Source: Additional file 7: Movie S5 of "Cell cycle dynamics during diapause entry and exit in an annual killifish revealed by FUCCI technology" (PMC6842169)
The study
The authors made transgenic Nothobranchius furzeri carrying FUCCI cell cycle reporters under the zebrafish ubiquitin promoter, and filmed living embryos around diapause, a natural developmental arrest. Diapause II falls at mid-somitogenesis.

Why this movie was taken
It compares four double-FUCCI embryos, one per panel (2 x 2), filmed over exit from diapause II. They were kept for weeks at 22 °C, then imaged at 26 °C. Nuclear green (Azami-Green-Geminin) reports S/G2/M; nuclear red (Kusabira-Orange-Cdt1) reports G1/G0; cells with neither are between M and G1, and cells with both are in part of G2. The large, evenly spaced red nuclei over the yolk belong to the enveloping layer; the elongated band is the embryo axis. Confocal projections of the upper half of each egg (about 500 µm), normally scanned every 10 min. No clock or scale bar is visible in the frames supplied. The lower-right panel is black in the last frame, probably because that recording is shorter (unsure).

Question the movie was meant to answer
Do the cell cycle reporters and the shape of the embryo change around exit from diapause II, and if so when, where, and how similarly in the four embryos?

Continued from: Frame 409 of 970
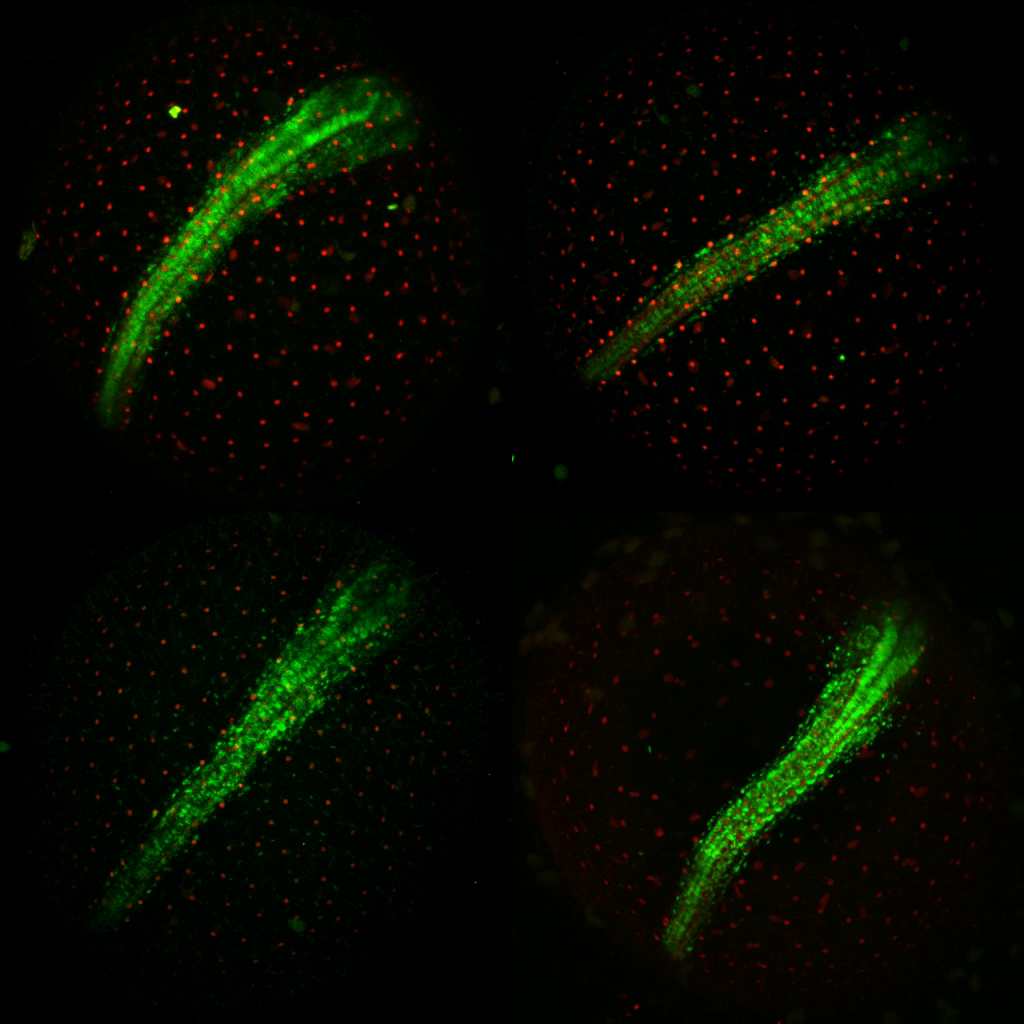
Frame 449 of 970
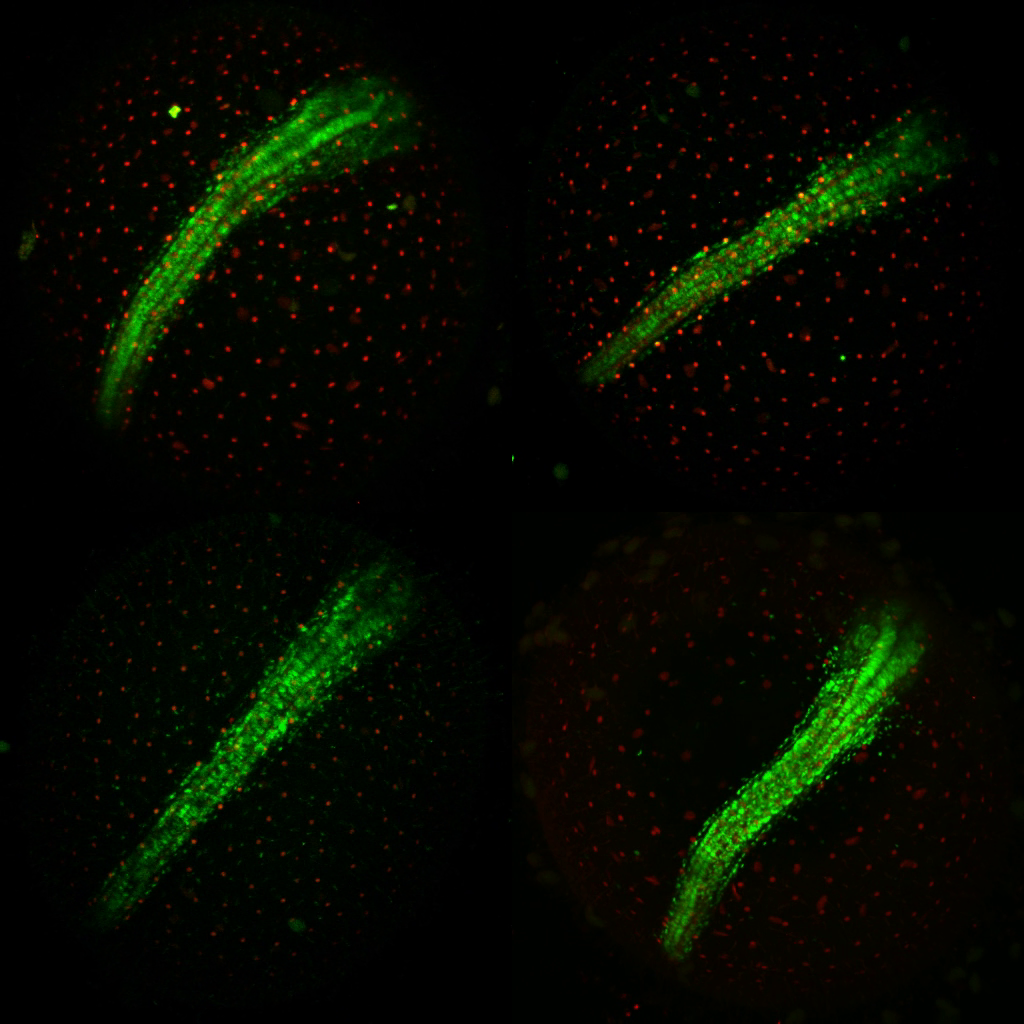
Posterior cells continue entering S/G2/M over these 1.5 hours, while the earliest embryo is moving past its Geminin peak. In the upper-right embryo, Geminin gains on Cdt1 through the posterior trunk and towards the tail, and the lower-left embryo fills in along its trunk and head. These later embryos thus keep closing the gap, supporting delayed rather than absent posterior re-entry.

In the upper-left embryo, Geminin dims by about a tenth in the anterior and middle trunk and less in the head, while its posterior trunk holds level. Anterior cells may now be finishing mitosis faster than others enter S phase, out of step with one another. Steady Cdt1 in its enveloping layer argues against a general loss of detection, and the unchanged posterior Geminin argues against uniform bleaching of that reporter.

In the lower-right embryo, Geminin-positive nuclei thicken the trunk flanks and the labelled posterior trunk broadens. Newly switched-on flank cells are the likelier cause, because the Cdt1-labelled middle trunk keeps its width. Axis length still barely changes.

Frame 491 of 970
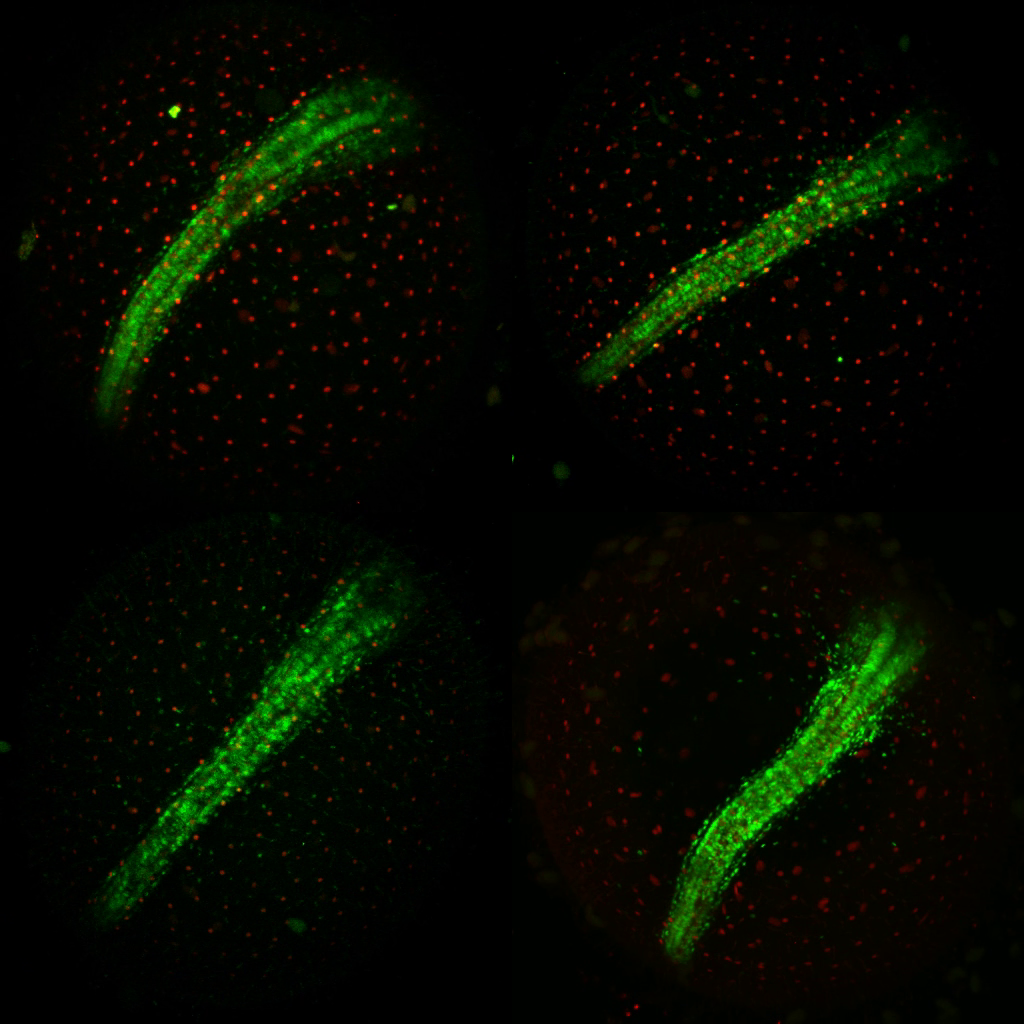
Cells in all four anterior trunks now seem to be leaving S/G2/M faster than they enter it, while cells further back are still filling with Geminin. Over these 1.6 hours the upper-left embryo loses about a fifth of its Geminin in the anterior and middle trunk, but its posterior trunk holds level. Cdt1 looks stronger along that mid-trunk only because Geminin dims over it; its own signal does not rise, so there is no evidence yet of cells accumulating in G1. The decline has no sudden step, so any divisions are out of step.

The upper-right and lower-left embryos are just past their anterior peak, dimming slightly there while their posterior trunks still brighten. In the upper-right embryo the posterior Cdt1-rich strip gives way to Geminin, again supporting delayed posterior re-entry.

In the lower-right embryo, Geminin falls along the middle of the anterior trunk while the flanks hold steady, so medial cells may be leaving first. More separate Geminin-positive nuclei now lie out from its flanks. Outward migration (perhaps of neural crest) or newly switched-on lateral cells could explain them. Axis length remains nearly constant.

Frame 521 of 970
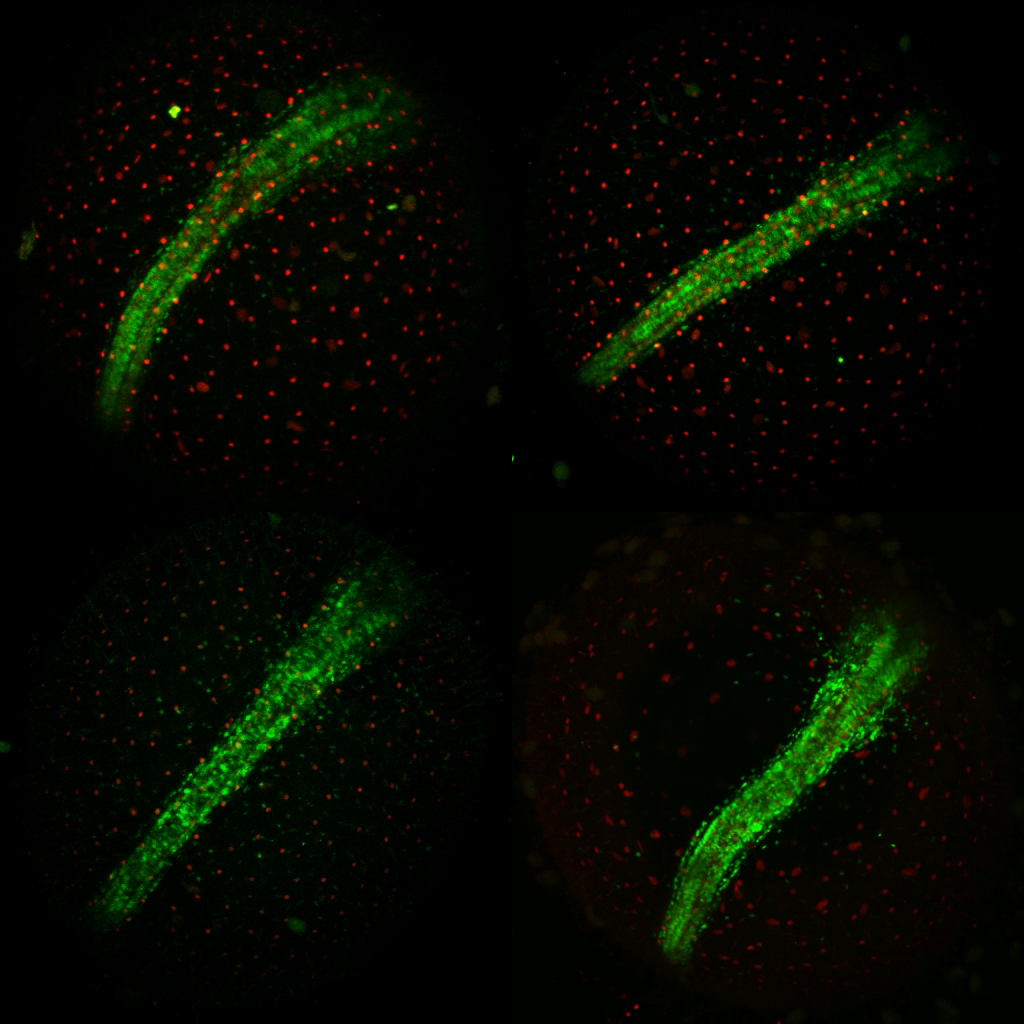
Cells in the four axes continue the same exchange over these 1.2 hours, anterior ones losing Geminin and posterior ones holding or gaining it, with little change in shape. In the upper-left embryo, Geminin falls by about another fifth from head to mid-trunk, as expected if unsynchronised divisions remove it faster than new S-phase entries replace it; its posterior trunk now begins to fall too. Much of the Cdt1 that becomes clearer over its trunk lies in spaced, discrete nuclei like those of the enveloping layer, so it is weak evidence that axis cells have reached G1.

The upper-right embryo has Geminin along almost its whole axis, but its anterior trunk is already declining as its posterior trunk and tail still gain. The lower-left embryo behaves the same way.

In the lower-right embryo, Geminin-positive nuclei form clearer rows along the posterior flanks while the trunk's midline dims, more in front than behind. Medial cells may be leaving S/G2/M as lateral ones remain in it, though tissue rearrangement could also explain this. Axis length still barely changes.

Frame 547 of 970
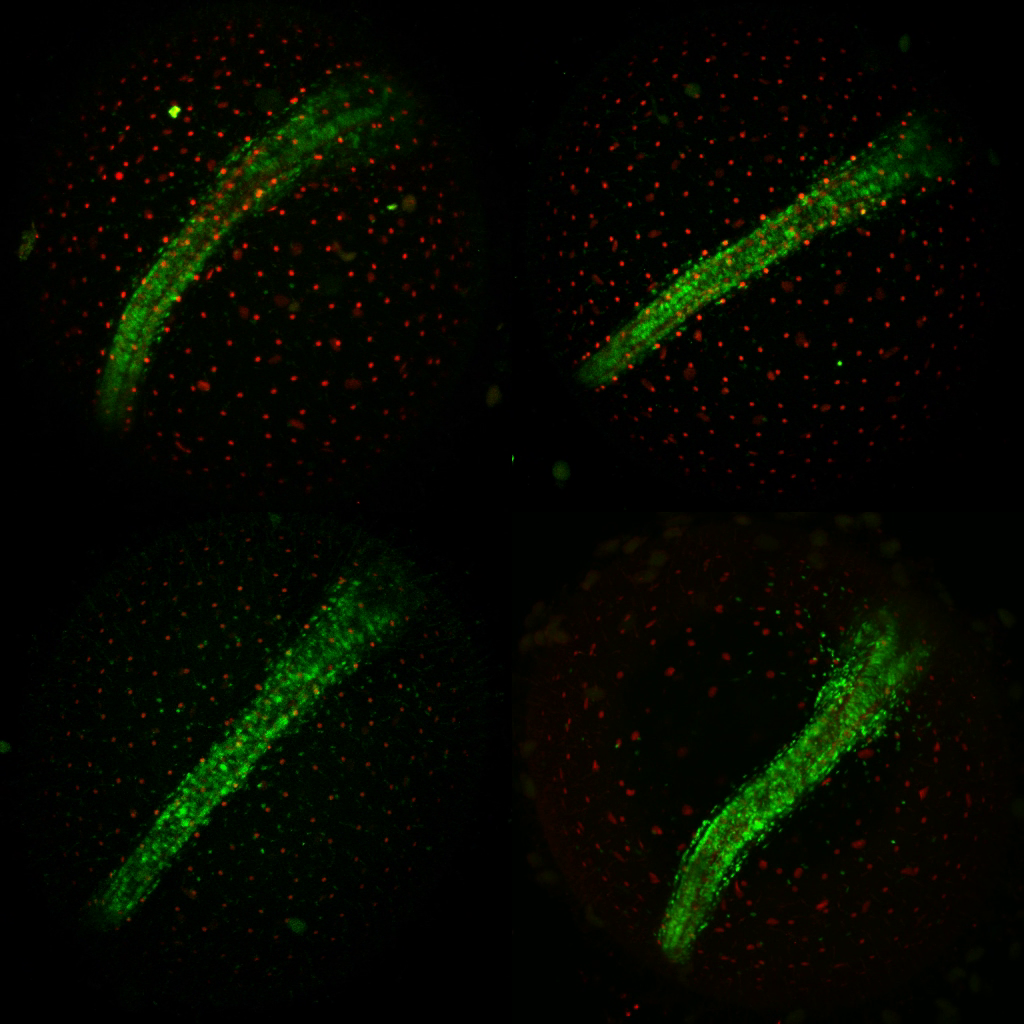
Cells in the anterior trunk of every embryo are now losing Geminin clearly, by about a sixth in the three later embryos and a quarter in the upper-left one over this hour. The posterior trunk and tail of the upper-right and lower-left embryos hold their signal. Loss of Geminin thus follows the same anterior-first bias as its gain, as expected if the cells that entered S phase first also divide first. Uniform bleaching would not spare the posterior trunk, but Cdt1 does not replace Geminin within the axis, so arrival in G1 is not shown and reduced reporter supply remains possible.

In the lower-right embryo, the flanks of the anterior trunk now dim as fast as its midline, so lateral cells there are following the medial ones, while the posterior flanks hold. Separate Geminin-positive nuclei become more numerous beside its trunk, but those beside the head lie no further out, so migration and local switching-on of Geminin remain equally possible. Axis length hardly changes.

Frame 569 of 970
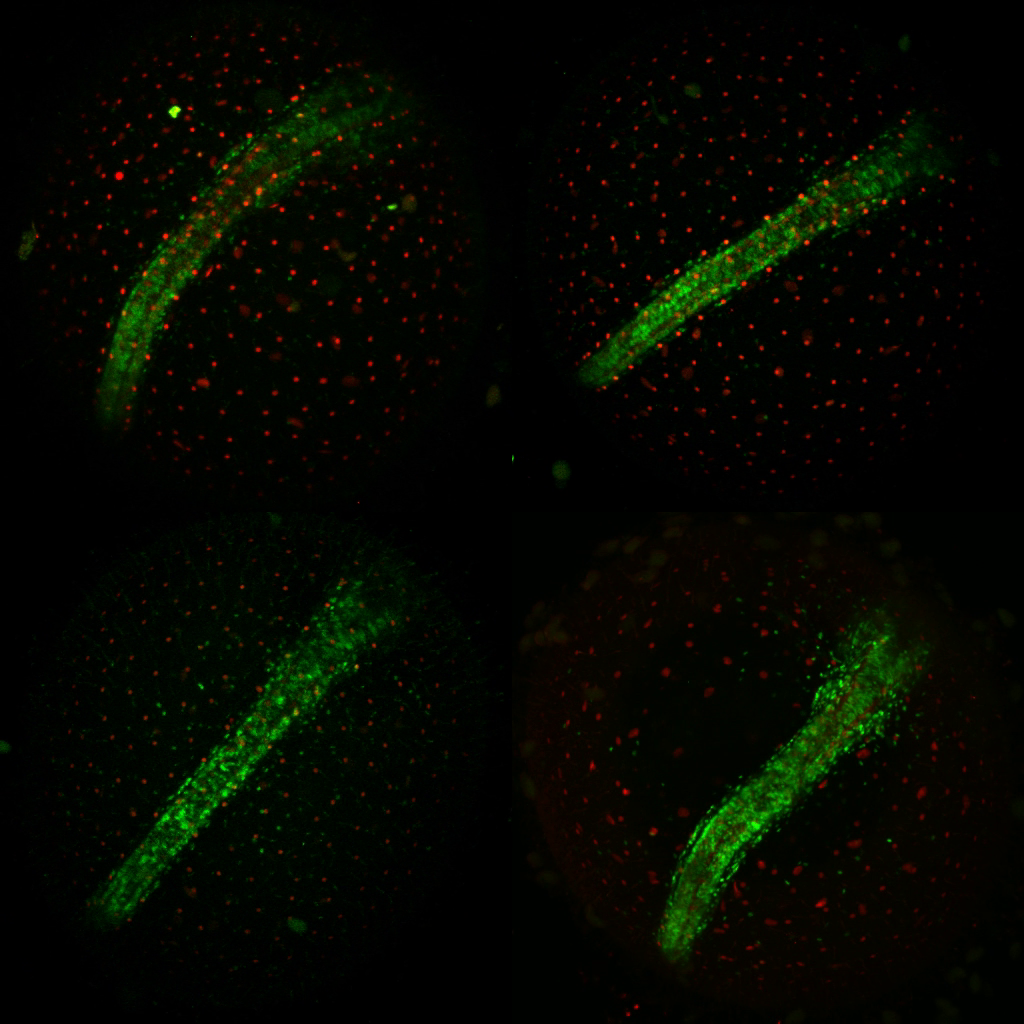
Cells across the anterior trunks keep leaving S/G2/M, and the lower-left embryo is now clearly part of this. Over these 50 minutes Geminin falls by about a fifth in all four anterior trunks. In the lower-right embryo the fall is similar at the midline and the flanks, so the medial-first difference no longer grows in front; only the posterior flanks lose less than the tissue between them. Narrow Cdt1-rich lines become clearer in its anterior trunk, one on each side of the Geminin-positive neural tissue rather than along the midline. Cdt1 does not rise there, so fading Geminin is probably unmasking cells that already held it.

The scattered nuclei beside its head increase slightly but do not clearly move further out, so migration gains no support. Over the upper-right embryo's yolk, one isolated Geminin-channel spot vanishes between two successive scans, within about 10 minutes. It had stayed bright and steady from the first frame, before the axis began cycling, so debris or a dead cell leaving view is more likely than a nucleus dividing. Axis length remains unchanged.

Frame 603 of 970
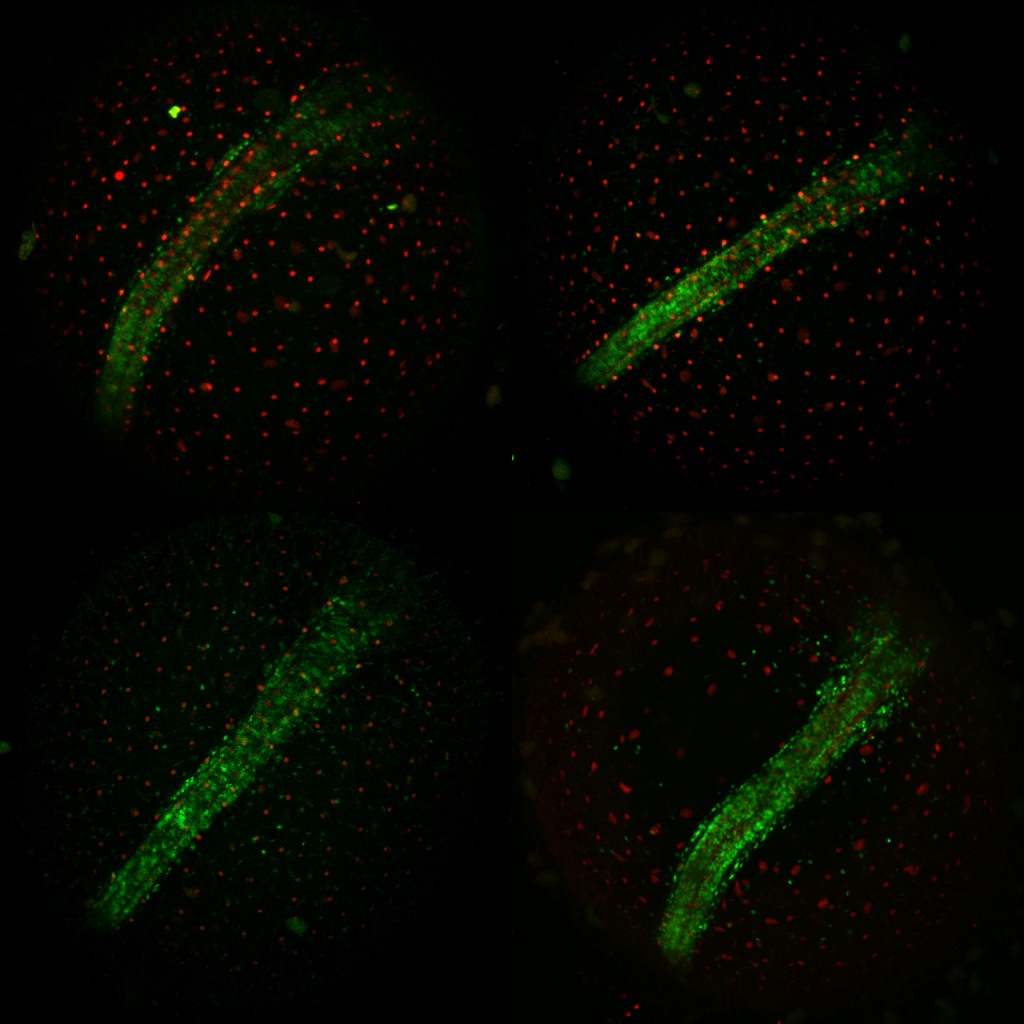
Cells beside the head of the lower-right embryo now seem to be dispersing over the yolk. Over these 1.3 hours the dense Geminin-positive groups on its anterior flanks lose about a third of their signal, while more separate Geminin-positive nuclei appear further out. This revives the migration reading that the last interval did not support. Cranial neural crest or another motile population could do this, but individual paths are not resolved, so some cells may simply be losing Geminin at the flank while others gain it further out.

In the same embryo the paired Cdt1-rich lines beside the neural tissue become traceable further back along the trunk. The flanks dim faster than the midline in the anterior and middle trunk, so lateral cells are following medial ones out of S/G2/M.

The upper embryos keep losing Geminin, the tail end of the upper-right one holding it longest, and the lower-left embryo fades strongly towards its head. The anterior-first decline is therefore shared, though reduced reporter supply may add to it. Axis length still hardly changes.

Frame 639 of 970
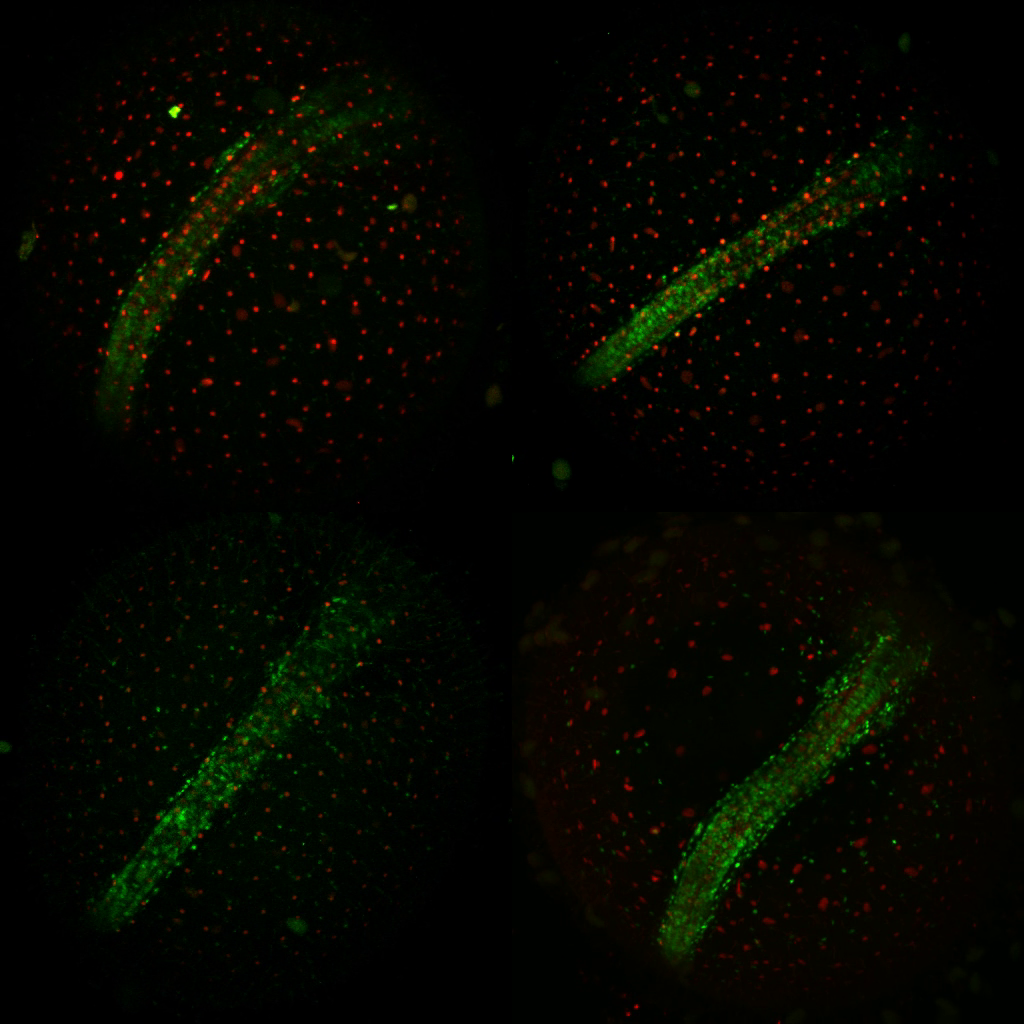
Cells further back are now the main ones leaving S/G2/M, while the most anterior tissue stops losing Geminin. Over these 1.4 hours the lower-right embryo's posterior flanks, which had outlasted the midline, lose about a quarter of their Geminin, slightly more than the tissue between them. Lateral cells are therefore following medial ones, although some separate flank nuclei remain bright, as expected from unsynchronised cycles. Cdt1 becomes more visible in the trunk interior without rising, so Geminin loss is again probably unmasking it. Geminin-positive nuclei over the yolk continue to increase gradually.

In the upper-right embryo the decline now reaches the posterior trunk and begins in the tail, which had held Geminin longest, extending the anterior-first sequence. In the upper-left embryo the head and anterior trunk have levelled off, and only the posterior trunk and tail still fade. The lower-left embryo becomes patchier, with scattered bright nuclei in a dimmer trunk. Axis length and the enveloping layer's Cdt1 barely change, so if cells are dividing, their divisions have not yet produced obvious elongation.

